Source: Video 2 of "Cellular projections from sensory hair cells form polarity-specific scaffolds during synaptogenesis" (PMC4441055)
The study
The authors use time-lapse confocal imaging and serial block-face electron microscopy to study how new hair cells of the zebrafish lateral line become innervated. Neuromasts are small sensory organs containing hair cells of two opposite polarities; each precursor division yields one hair cell of each polarity.

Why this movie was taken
It follows a newly born sibling pair in a living, anaesthetised larva at 2–4 days post-fertilization; no nerve ablation is mentioned. Hair cells are green and afferent terminals magenta. The exact line is not given for this movie; the paper's lines include myo6b:actin-GFP (hair cells) and hspGFF4A; UAS:nfsb-mCherry (lateral line neurons). The nascent pair is at the lower edge of the cluster; two older pairs are in the middle and top. Single panel, viewed tangential to the body surface, anterior left, dorsal up. The segment covers 8 h in 32 frames; Methods give 20-min intervals, which does not match exactly. No clock or scale bar is visible.

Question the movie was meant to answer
How do the shapes of young and older hair cells behave over time, and how do they relate to the nearby afferent terminals?

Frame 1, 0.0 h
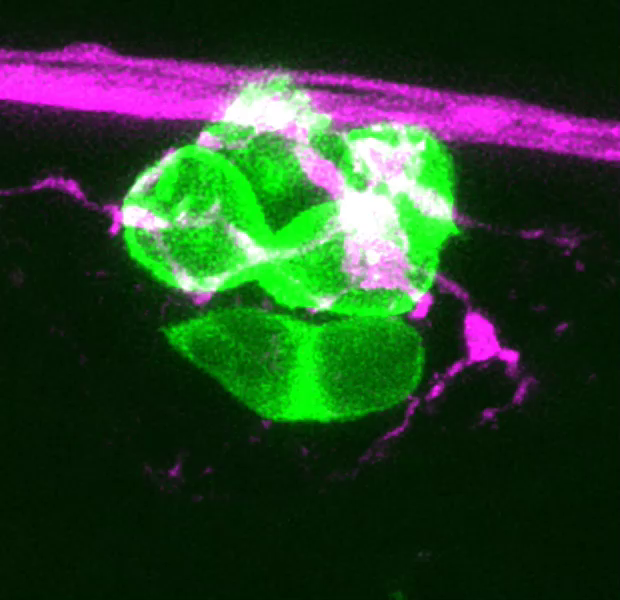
The neuromast is caught here at an early step in adding hair cells: a new sibling pair lies on the ventral edge of an older cluster already wrapped by afferent terminals. Each hair cell turns deflection of its apical hair bundle into transmitter release from its base. Lateral line neurons, whose axons run in the nerve along the dorsal side, receive that signal. In other work each afferent forms synapses almost only with hair cells of one polarity, although many terminals also lie close to cells of the other (PMC5997450). Every new pair, one cell of each polarity, must therefore find suitable terminals among neighbours that are already wired.

The older cells carry strong hair-cell label, and thick afferent processes cross and border them, as expected of established innervation, although overlap at this resolution cannot prove synapses. The new siblings are dimmer, probably because the reporter has had less time to accumulate. They are smooth-sided and still pressed together along a broad shared border; only the anterior sibling tapers to a blunt point. No thick terminal covers either one, but fine afferent branches with a large swelling lie just posterior, one passing close to the posterior sibling.

The movie can now test whether afferents grow to passive young cells, or the young cells themselves change shape and reach toward terminals.

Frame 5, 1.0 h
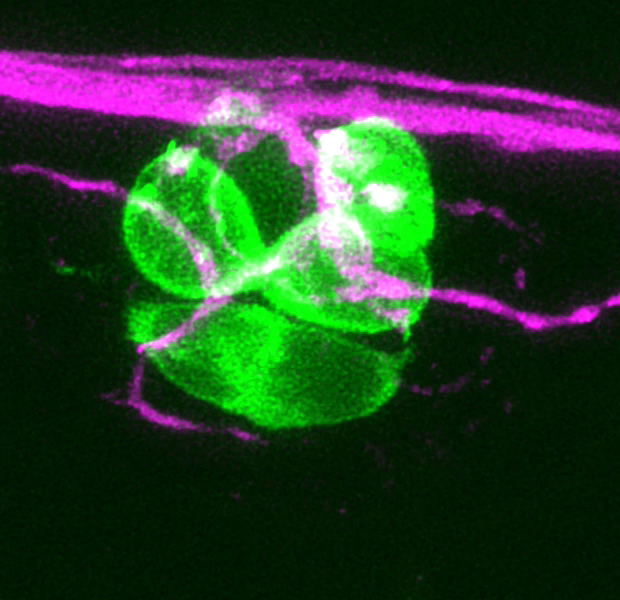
The afferent arbor is exploring faster than the hair cells are changing position. The branch and swelling beside the posterior sibling were lost within about 20 minutes, so that proximity was transient, while another process lengthened posteriorly from the older cells. Around half an hour, afferent label appeared between the anterior older cell and the anterior sibling. By 1.0 h a thin neurite crosses that sibling's dorsal-anterior corner, then bends around its ventral side. This is probably cytoskeleton-driven sampling; overlap does not show a synapse.

The young cells are not passive either. The anterior sibling put out short spikes at its tapered end near the arriving afferent, then broadened there; the posterior sibling has just formed a small point facing the older cell above it. Their shared border, broad from the start, has tilted from nearly upright to oblique, so the siblings are probably still settling against each other. In other neuromasts new siblings swap positions by rotating around each other (PMC10259515), and extend basal projections only in the hours after that rearrangement (PMC5997450); this pair is probably near that transition. The older cells stay largely rounded, apart from small tips. Which partner initiates contact remains unresolved, since both moved over the same period.

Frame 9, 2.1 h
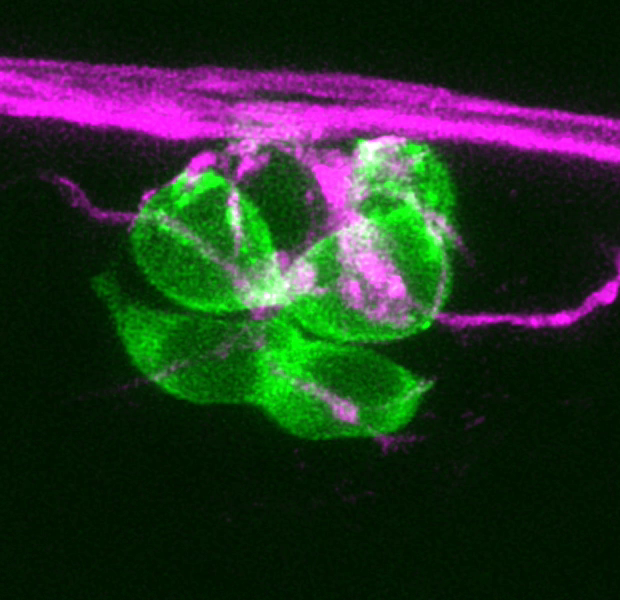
Both partners are now searching at once, but with different outcomes. The anterior sibling turned its tapered end into a protrusive front: a lobe with fine spikes by 1.3 h, a thin dorsal filament by 1.8 h, then one broad extension rising beside the anterior older cell by 2.1 h. Fine spikes giving way to a broader process within 20 minutes suggests actin-driven remodelling. The front turns dorsally, away from the afferent branch that crosses this cell's own body, so contact with that branch is probably not what sustains it. It rises on the side where another neurite leaves the dorsal part of the older cell, but has not reached that neurite. The posterior sibling has grown a shorter spike from its outer end.

Meanwhile the afferent lost most of its earlier loop and re-extended from the junction between the older cells, first as a long thin process passing close to the anterior sibling's spiked end at 1.5 h. By 1.8 h it forked, with a branch over each sibling; the branch over the posterior sibling has since thickened into a swelling, while the other remains thin. This may be early stabilization, but overlap cannot show a synapse. The siblings now meet across a narrower border, lying more side by side. The older cells stay rounded; the anterior one shows a single fine filament at 1.3 h, gone by the next image, so mature cells are not wholly inert but do not sustain an outreach.

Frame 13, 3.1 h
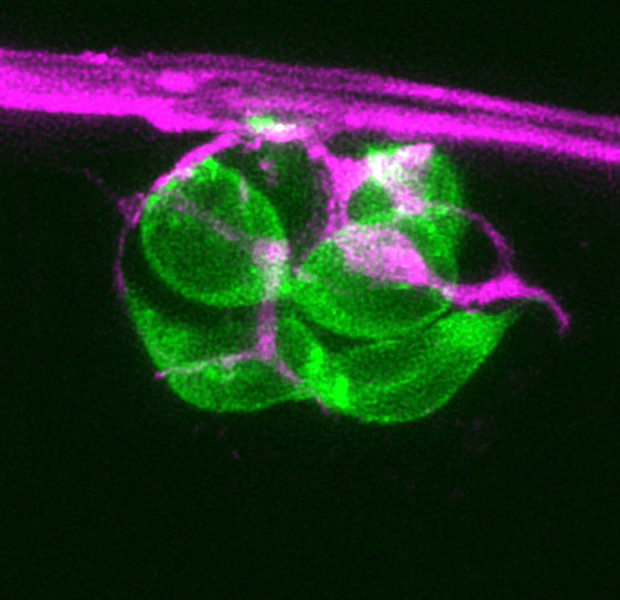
The young hair cells now reach to afferents rather than only being visited. By 2.3 h the anterior sibling had drawn its broad front into a long, thin projection that curved around the anterior older cell and met a neurite on that cell's dorsal side. At that time little afferent label lay along it; a faint strand followed it by 2.6 h, and by 2.8 h a thick one lined its whole length while the projection was still extended, joining the terminals at both ends. The neurite therefore probably grew along the projection rather than being drawn down as it withdrew, though it may have grown from either end. By 3.1 h the hair-cell projection has shrunk to a stump and only a thinner neurite still traces the path to the sibling's shoulder.

The posterior sibling elongated toward the posterior afferent, which was shortening and thickening, and its tip now lies just beneath it.

The swelling over the posterior sibling shrank to a spot by 2.3 h and was gone by 2.6 h, so it was not early stabilization; a long ventral branch past the anterior sibling also retracted. What remains is a fork, with one arm across the anterior sibling and one reaching between the siblings. The older cells, rounded and still overlain by thick terminals, send out no comparable projections.

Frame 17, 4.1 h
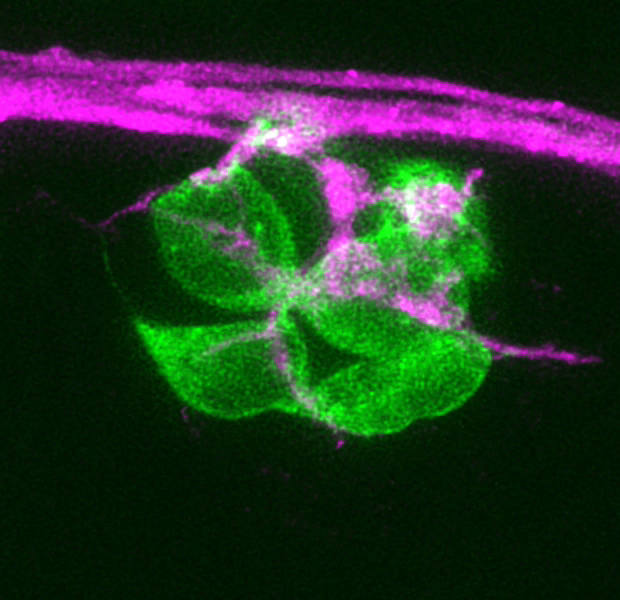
The anterior sibling repeats its reach, so its earlier projection was not a one-off, and the contact at 3.1 h did not last. The neurite along the anterior older cell thinned and was gone by 3.6 h, leaving the sibling with only short spikes. By 3.9 h the sibling had sent a broader, veil-like projection dorsally, meeting a short neurite coming the other way. Both grew within one interval, so this round does not show which led. By 4.1 h the projection had narrowed to a faint thread still running to the bend in that neurite, probably tethered by adhesion while the rest retracted.

The siblings' inner ends parted by 3.4 h as the fork between them withdrew. An afferent then regrew into the gap, touching both cells' inner ends before extending past their ventral edge, while the siblings came back together. The posterior sibling's tip rounded up, spiked briefly, then settled broadly beneath the posterior afferent, whose free branches thinned. Terminals over the older cells shifted but persisted.

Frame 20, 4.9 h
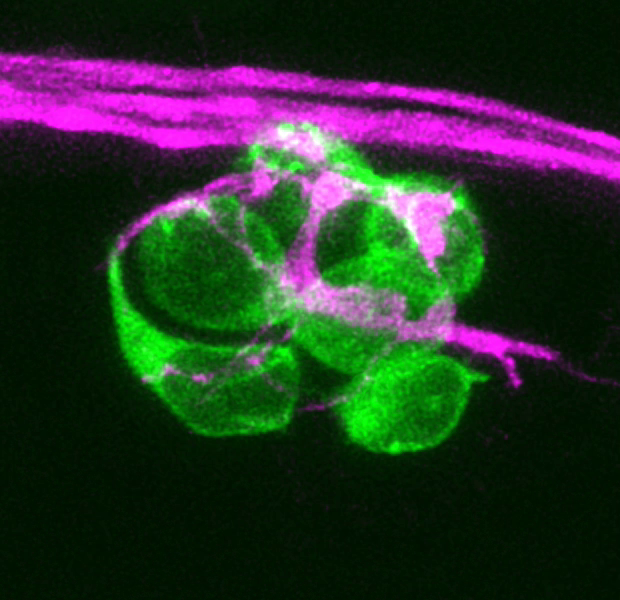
The anterior sibling makes its third and sturdiest reach, close to the path the thread marked at 4.1 h. The thread may have guided this regrowth, but the intervening images do not show whether it persisted, so the cell may simply have extended again through the same space. By 4.4 h the projection has a wide base again, and by 4.6 h it curves up around the anterior older cell, probably by actin-driven extension. Two neurites border it: one bends down from the older cell's dorsal side toward its tip, and at 4.4 h a thin strand from the terminals between the older cells also runs up its inner edge, fading by 4.6 h. By 4.9 h the projection and the dorsal neurite overlap end to end and that neurite has thickened. The hair cell covers most of the distance, supporting an active role for it, though overlap still cannot show a synapse.

The cell keeps reaching although another afferent branch already overlies its body. That branch ran to its outer edge, swelled by 4.6 h, then thinned into beaded strands, so apparent contact alone does not end the search.

The siblings separate by 4.6 h. The posterior one withdraws its inner tail, rounds up and puts out a spike toward the posterior afferent, which has thickened and branched. A thin neurite now enters the gap. The older cells still send out no comparable projections.

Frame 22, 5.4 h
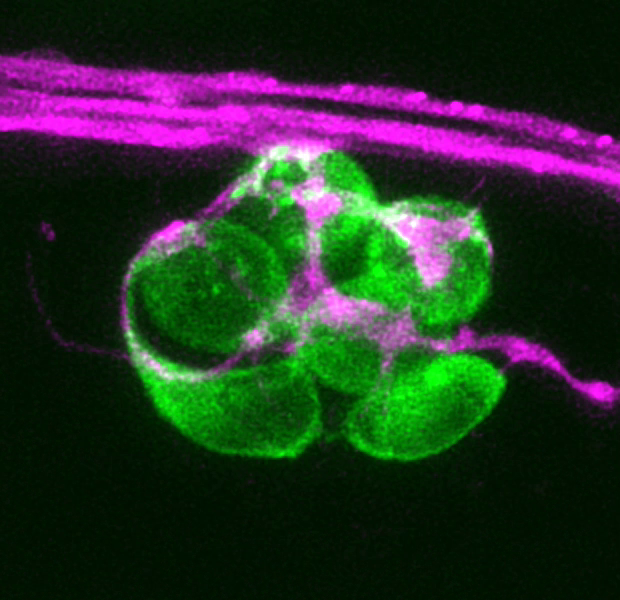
The third reach repeats, more strongly, the change in the afferents first seen at 2.8 h: neurite again runs along the anterior sibling's projection instead of only meeting its tip. Afferent label follows the outer side of the anterior older cell, overlaps the narrowed projection down to its base, then continues along the sibling's dorsal border to the terminals between the older cells. Seeing this on two separate reaches suggests that the projection serves as an adhesive track, although the neurite could here have been drawn down as it thinned; a repeated image in the recording hides the order. Two branches may meet here, so the loop need not be one axon.

The beaded strands across this sibling's body are nearly gone, suggesting that contact is being redistributed to its dorsal edge. Exploration continues, because a fine, bulb-tipped neurite now extends anteriorly into empty territory.

The posterior sibling has lost its spike and elongated toward the posterior afferent, which bends ventrally past it with a swollen end. The neurite in the gap has pulled back, leaving a short branch over this cell. The older cells keep their thick terminals.

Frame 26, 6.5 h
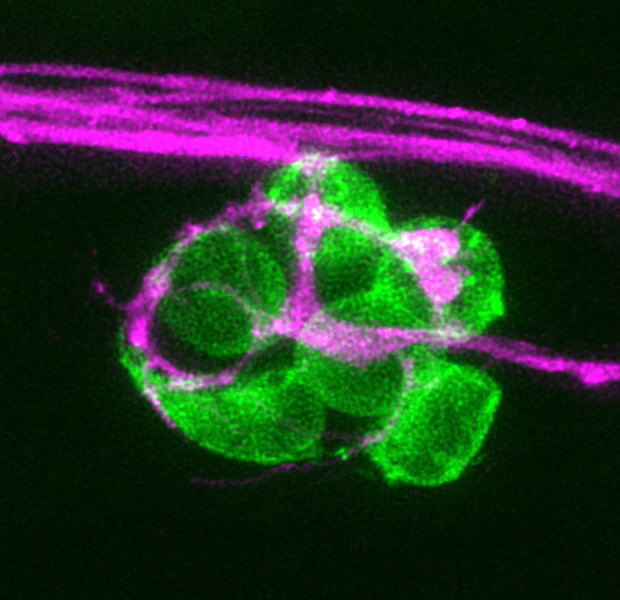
The anterior sibling gives up its long reach, but this time the afferent stays. By 5.9 h the hair-cell projection has largely withdrawn to the cell body, while the neurite around the anterior older cell persists, swells and sprouts fine filopodia near its bend, and is a thick loop by 6.5 h. After the first reach, by contrast, the neurite was lost within about half an hour of withdrawal. Hair-cell outreach may therefore help bring a neurite in, while something else, perhaps adhesion or added cytoskeleton in the neurite, holds it; whether the outreach is required is not tested here. Synapses remain unproven. A short hair-cell protrusion rises outside the loop at 6.5 h, so the cell is not fully quiet.

The exploratory neurite into empty territory mostly retracted by 5.7 h. New growth instead follows the siblings: one branch down the anterior sibling's outer edge, and another that repeatedly reshaped over the posterior sibling before running through the gap and beneath the anterior one. The posterior sibling drew in its elongated end and became compact, with only short spikes. Terminals on older cells persist, though one holds a fine dorsal filament, so mature arbors still sample.

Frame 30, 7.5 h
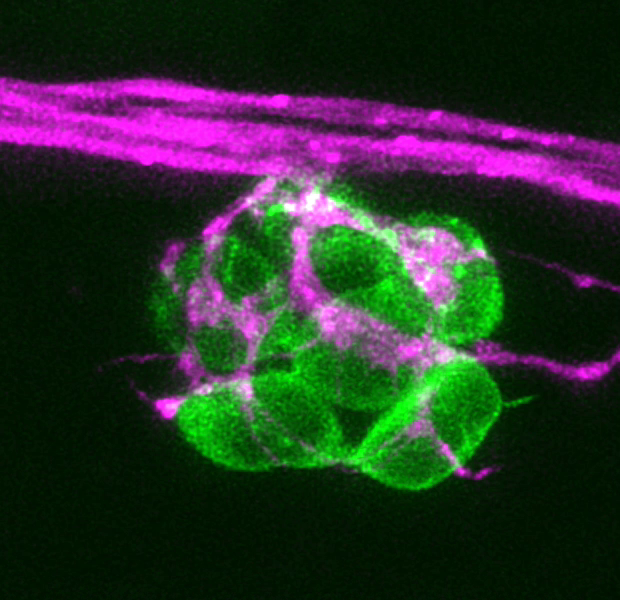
The anterior sibling quietens while the afferents keep remodelling, so its innervation is not settled. Its short protrusion lengthened into a fine spike beside afferent filopodia at 6.7 h and withdrew by 7.0 h; another faint spike left its outer corner at 7.2 h. By 7.5 h the cell is compact and largely smooth. The thick loop opened between 6.7 and 7.0 h, leaving afferent endings at the sibling's outer corner and dorsal edge; by 7.2 h the corner ending was small and spiky. A thin strand meanwhile ran from the dorsal edge across the cell to its ventral inner end, so afferent overlap moved but was never lost. By 7.5 h afferent label again follows the cell's dorsal border to the corner ending, now swollen, with thin strands still crossing its body. This regained border contact came without a new long hair-cell reach, although a change in focal depth may exaggerate the rearrangement.

The posterior sibling stretched its inner end toward its sister, and the two touch ventrally by 7.2 h. The thick branch running through the gap at 6.7 h was replaced by thin strands; one over this sibling had thickened into a branched ending by 7.5 h, perhaps early stabilization. A fine hair-cell spike still projects posteriorly. Terminals among the anterior older cells have broadened, but those cells still make no long projections.

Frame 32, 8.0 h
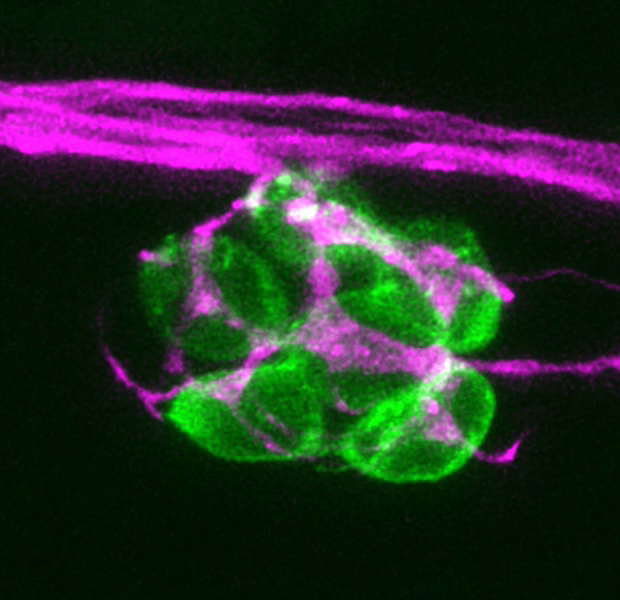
Afferent contact with the new pair broadens as both siblings end without long projections, suggesting a shift from hair-cell outreach to afferent consolidation, though not yet stable wiring. On the posterior sibling, the branched ending of 7.5 h fills into a wide patch by 7.7 h and persists at 8.0 h, strengthening the case for early stabilization. That cell loses its posterior spike and rounds up; its pointed inner end becomes blunt, leaving only fine strands across the gap to its sister.

Afferent label also spreads into a broad wedge on the anterior sibling's dorsal side, while strands across its body persist. Exploration continues from these contacts: a neurite sweeps away from the anterior sibling's outer corner, another hooks beyond the posterior sibling, and a short, swollen-tipped branch enters the gap, then bends posteriorly.

Over eight hours, young cells repeatedly reached toward afferents while older cells kept terminals without comparable projections. This supports active hair-cell participation, but cannot establish synapses or polarity matching.

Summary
A neuromast adds hair cells in sibling pairs, and lateral line afferents must find each new cell among neighbours already innervated. At 0.0 h the new siblings were smooth, dim and pressed together, while older cells already carried thick terminals. By 1.0 h both partners were active: afferent branches appeared and vanished within about 20 minutes, and the young cells put out spikes. The anterior sibling then reached around the anterior older cell three times, at about 2.1–2.8, 3.9–4.1 and 4.4–5.4 h, probably by actin remodelling. On the first reach it met a neurite (2.3 h), and afferent label lined the extended projection by 2.8 h, but both projection and neurite were gone by 3.6 h. The third reach met a thickening neurite (4.9 h), which again ran along the projection (5.4 h). The projection had largely withdrawn by 5.9 h. This time the neurite stayed and formed a thick loop by 6.5 h, opened by 7.0 h, and regained the cell's dorsal border by 7.5 h. The posterior sibling made shorter, transient extensions. By 8.0 h both cells lacked long projections and afferent label had spread over them, most broadly over the posterior one, suggesting consolidation rather than finished wiring.

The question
The movie answers the shape question clearly for this one pair. The young cells repeatedly extended and withdrew projections, the longest from the anterior sibling (2.3, 4.9 and 5.4 h), whereas older cells stayed largely rounded, with only small tips and one brief filament (1.3 h). Their relation to afferents is answered partly. Projections met or overlapped neurites at 2.3–2.8, 3.9–4.1, 4.9 and 5.4 h, neurite came to lie along the projection in two of three reaches, and the afferent remained after withdrawal at 6.5 h, supporting active hair-cell participation. However, neurites also moved on their own, and border contact was regained at 7.5 h without a long projection. In the study's neuromast without lateral line neurons, young cells also extend large projections, so afferents are not required to start them. Attraction, a need for projections in wiring, synapses and polarity matching are not shown here.

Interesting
1. The anterior sibling kept reaching along one route while another afferent already overlay its body (4.9 h). It may seek a particular afferent, perhaps one matching its polarity, or simply follow a permissive path. The repetition is clear; selectivity is a guess, although in electron microscopy young cells without ribbon synapses already touched mainly polarity-appropriate terminals (PMC5997450). Label single afferents and hair-bundle polarity, and alter polarity with Emx2.

2. The siblings behaved unequally: one made long projections, the other mainly short extensions toward a nearby afferent. This could reflect polarity or distance to terminals. Confidence in the difference is high, but only for this pair; the cause is unknown. Compare many pairs and ablate the nearby branch.

3. The siblings parted by 3.4 h, rejoined, separated again by 4.6 h and touched by 7.2 h, with neurites entering the gap. Afferents or unlabelled support cells might wedge them apart, or adhesion might fluctuate. Confidence is moderate because focus shifts. Image membranes and support cells in three dimensions, with and without afferents.

